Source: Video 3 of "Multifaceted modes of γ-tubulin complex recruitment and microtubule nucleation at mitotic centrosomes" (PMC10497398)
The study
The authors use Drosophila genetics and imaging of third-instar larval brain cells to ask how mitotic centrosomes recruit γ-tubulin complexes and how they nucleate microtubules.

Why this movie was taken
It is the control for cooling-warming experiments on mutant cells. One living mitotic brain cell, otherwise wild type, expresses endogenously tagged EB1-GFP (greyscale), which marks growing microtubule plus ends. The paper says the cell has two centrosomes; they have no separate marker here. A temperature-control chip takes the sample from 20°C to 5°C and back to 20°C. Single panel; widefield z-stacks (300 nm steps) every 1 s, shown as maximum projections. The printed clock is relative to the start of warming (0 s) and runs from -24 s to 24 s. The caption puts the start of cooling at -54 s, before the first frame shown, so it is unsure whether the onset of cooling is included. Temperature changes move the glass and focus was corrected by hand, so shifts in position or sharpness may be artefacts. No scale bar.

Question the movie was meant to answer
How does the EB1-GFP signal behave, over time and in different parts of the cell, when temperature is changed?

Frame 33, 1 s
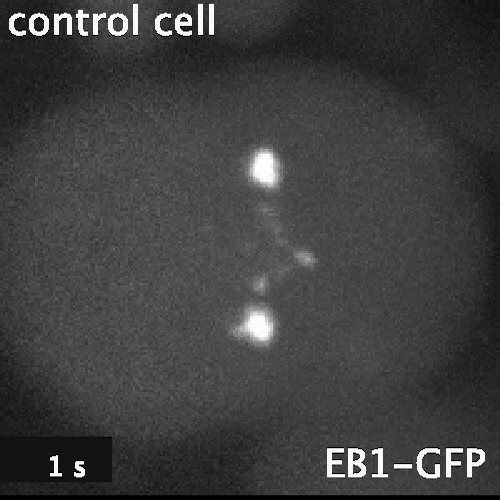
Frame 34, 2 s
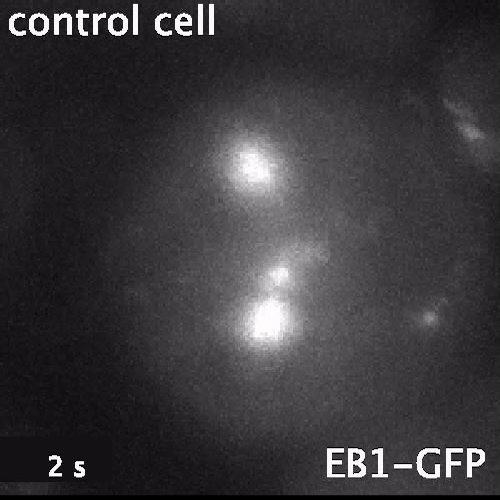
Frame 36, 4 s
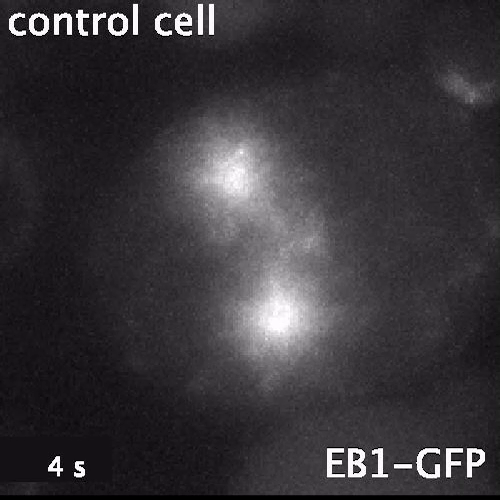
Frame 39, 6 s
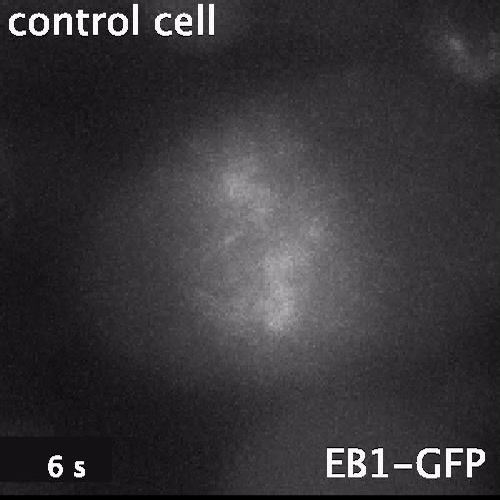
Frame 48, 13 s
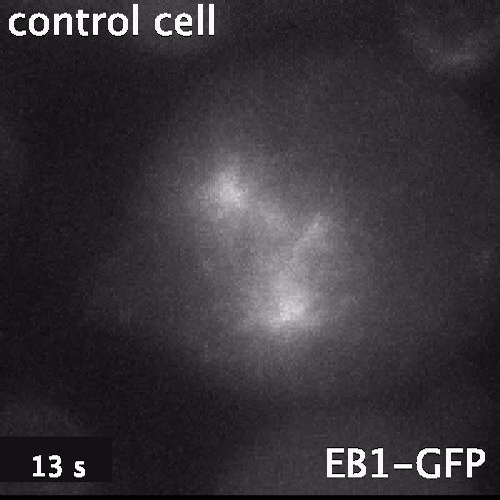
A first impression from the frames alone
A fixed non-polar EB1 site appears with the first centrosomal signal and recurs for about 20 s. Seen: at 1 s, the first frame with any polar EB1, a separate spot lies beside mid-spindle, about a fifth of the cell's width from the lower pole. EB1 recurs close to the same place as the outer tip of the extension at 2-4 s, a spot at 7-8 s, the end of the streak at 13 s and a patch at 16-19 s. Known: fly plus ends usually advance only a fraction of a micrometre per second. Inference: ends newly nucleated at a centrosome at 0-1 s would probably not reach this far, so the site may be the end of a surviving kinetochore fibre, a displaced chromosome or a local nucleating site. The notes treat the spots, arm and streak separately and do not link them as one recurring location. The uncertain clock and absent scale bar weaken the speed argument.

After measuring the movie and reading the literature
Microtubules restart between the poles, probably at chromosomes
In one chilled and rewarmed dividing fly brain cell, growing microtubule ends came back in the same recorded second at both poles and at a place between them, probably on the chromosomes, where the regrowing spindle then stayed bent for about 20 seconds.

What cannot be tested here comes first: the movie has no DNA or kinetochore marker, there is no second control EB1 cell, and temperature was not logged. The claim is for 1 of 1 control cells and one warming.

Seen: at 1 s, the first frame with focal EB1, a 24 SD spot lies beside mid-spindle with fainter beads between it and both poles. It is the corner of a bent chain. That side passes 4 SD in 23 of 24 distinct frames, the mirror side in none. The corner drifts outward for about 15 s, and later it is the bend of a bridge. It is as steady in the image (0.37 um) as relative to the poles (0.42 um), so 'a fixed site' in the spindle is stronger than the data allow.

Polar growth is a poor source. The site is 3.5-4.2 um from the poles, yet each aster in that same image has a half-maximum radius of 0.7 um. The cell moved during that stack, so the 1 s geometry is unsafe, but the bend is seen again in later frames.

Probable cause, not shown: growth in the chromosome or kinetochore region. The spot's position along the axis (0.57) matches the old EB1 equator (about 0.6), and its 2 um offset is at that band's edge. Fixed wild-type cells in the paper show DNA beside the line between the centrosomes after cooling or warming. In the mutant EB1 movie, middle and pole pass 6 SD together at about 2 s, and the authors name chromosomal regions. Against: in the cold, weak EB1 lay near the cell centre, some 60 px from the later site, which itself had 2 SD or less, and nothing returns on the equator's other side. The mutant also kept a weak mid-spindle streak in the cold, so surviving stubs are as possible as new nucleation.

The biology is known: EB1-GFP fly embryos regrow at centrosomes and chromatin after cold (PMC3898610), and S2 cells at centrosomes and kinetochores (PMC9323100). The source's Fig. 3I prints this control spot unmarked. What is left is its 1 s timing and off-axis place in one control larval brain cell, of low interest until repeated with a chromosome marker.

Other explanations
(a) Plus ends that grew from a centrosome: 6%. For: limbs connect to both poles. Against: more than 3 um when asters are under 1 um in the same image.
(b) Motion during the frame-33 stack: 8% that it creates the apparent site. For: doubled cell outline, so slices may be shifted sideways and the 1 s geometry is unsafe. Against: the same bend is seen in later frames.
(c) Another cell or an object at a different depth: 5%. For: the site is as steady in the image as in the pole frame, so the pole-frame argument I gave earlier does not exclude this. Against: a bridge joins it to both poles, and it moves outward with the bend.
(d) Acentrosomal growth in cytoplasm away from chromosomes: 6%. Against: axial match to the old equator. No DNA marker, so not excluded.
Within the favoured class, surviving stubs versus new nucleation: undecided. For stubs: weak cold EB1 near the centre here, and a 4-6 SD mid-spindle streak in the cold in Video 4; Fig. S2A shows control centrosomes do not always lose all Jupiter signal. For new growth: 2 SD or less at the site itself in the cold, though EB1 does not mark non-growing stubs.

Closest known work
Nearest: PMC3898610 (Hayward 2014, opened in passages). Live fly embryos with EB1-GFP after cold regrow microtubules at centrosomes and around chromatin. Same marker, perturbation and conclusion; differs in cell type (syncytial embryo), with histone label in parallel movies.
PMC9323100 (Popova 2022, opened in passages): S2 cells after 3 h at 0 C regrow from centrosomes and kinetochores, scored in fixed cells at 30 s, with weak kinetochore signals already at 20 s and k-fibre remnants in a few cells.
PMC10497398 (source, opened): states it for the mutant larval brain cell.
PMC317275 and PMC4042853 (search abstracts only, not opened): non-centrosomal microtubule formation in fly spermatocytes.
Left as new: the 1 s timing and off-axis position in one control larval brain cell.

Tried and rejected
Fixed relative to the poles: not supported over fixed in the image (0.42 against 0.37 um rms), so dropped as an argument. Strict fixity: rejected, outward drift. Mid-spindle first in Video 4: my earlier wording; the time course shows middle and pole crossing together at about 2 s. First cold average: its registration returned zero shifts, so it was repeated on a label-free crop with shifts up to 8 px: no EB1 at the site, weak EB1 near the centre. Comet tracking to the site: not attempted, blurred 1 s projections.

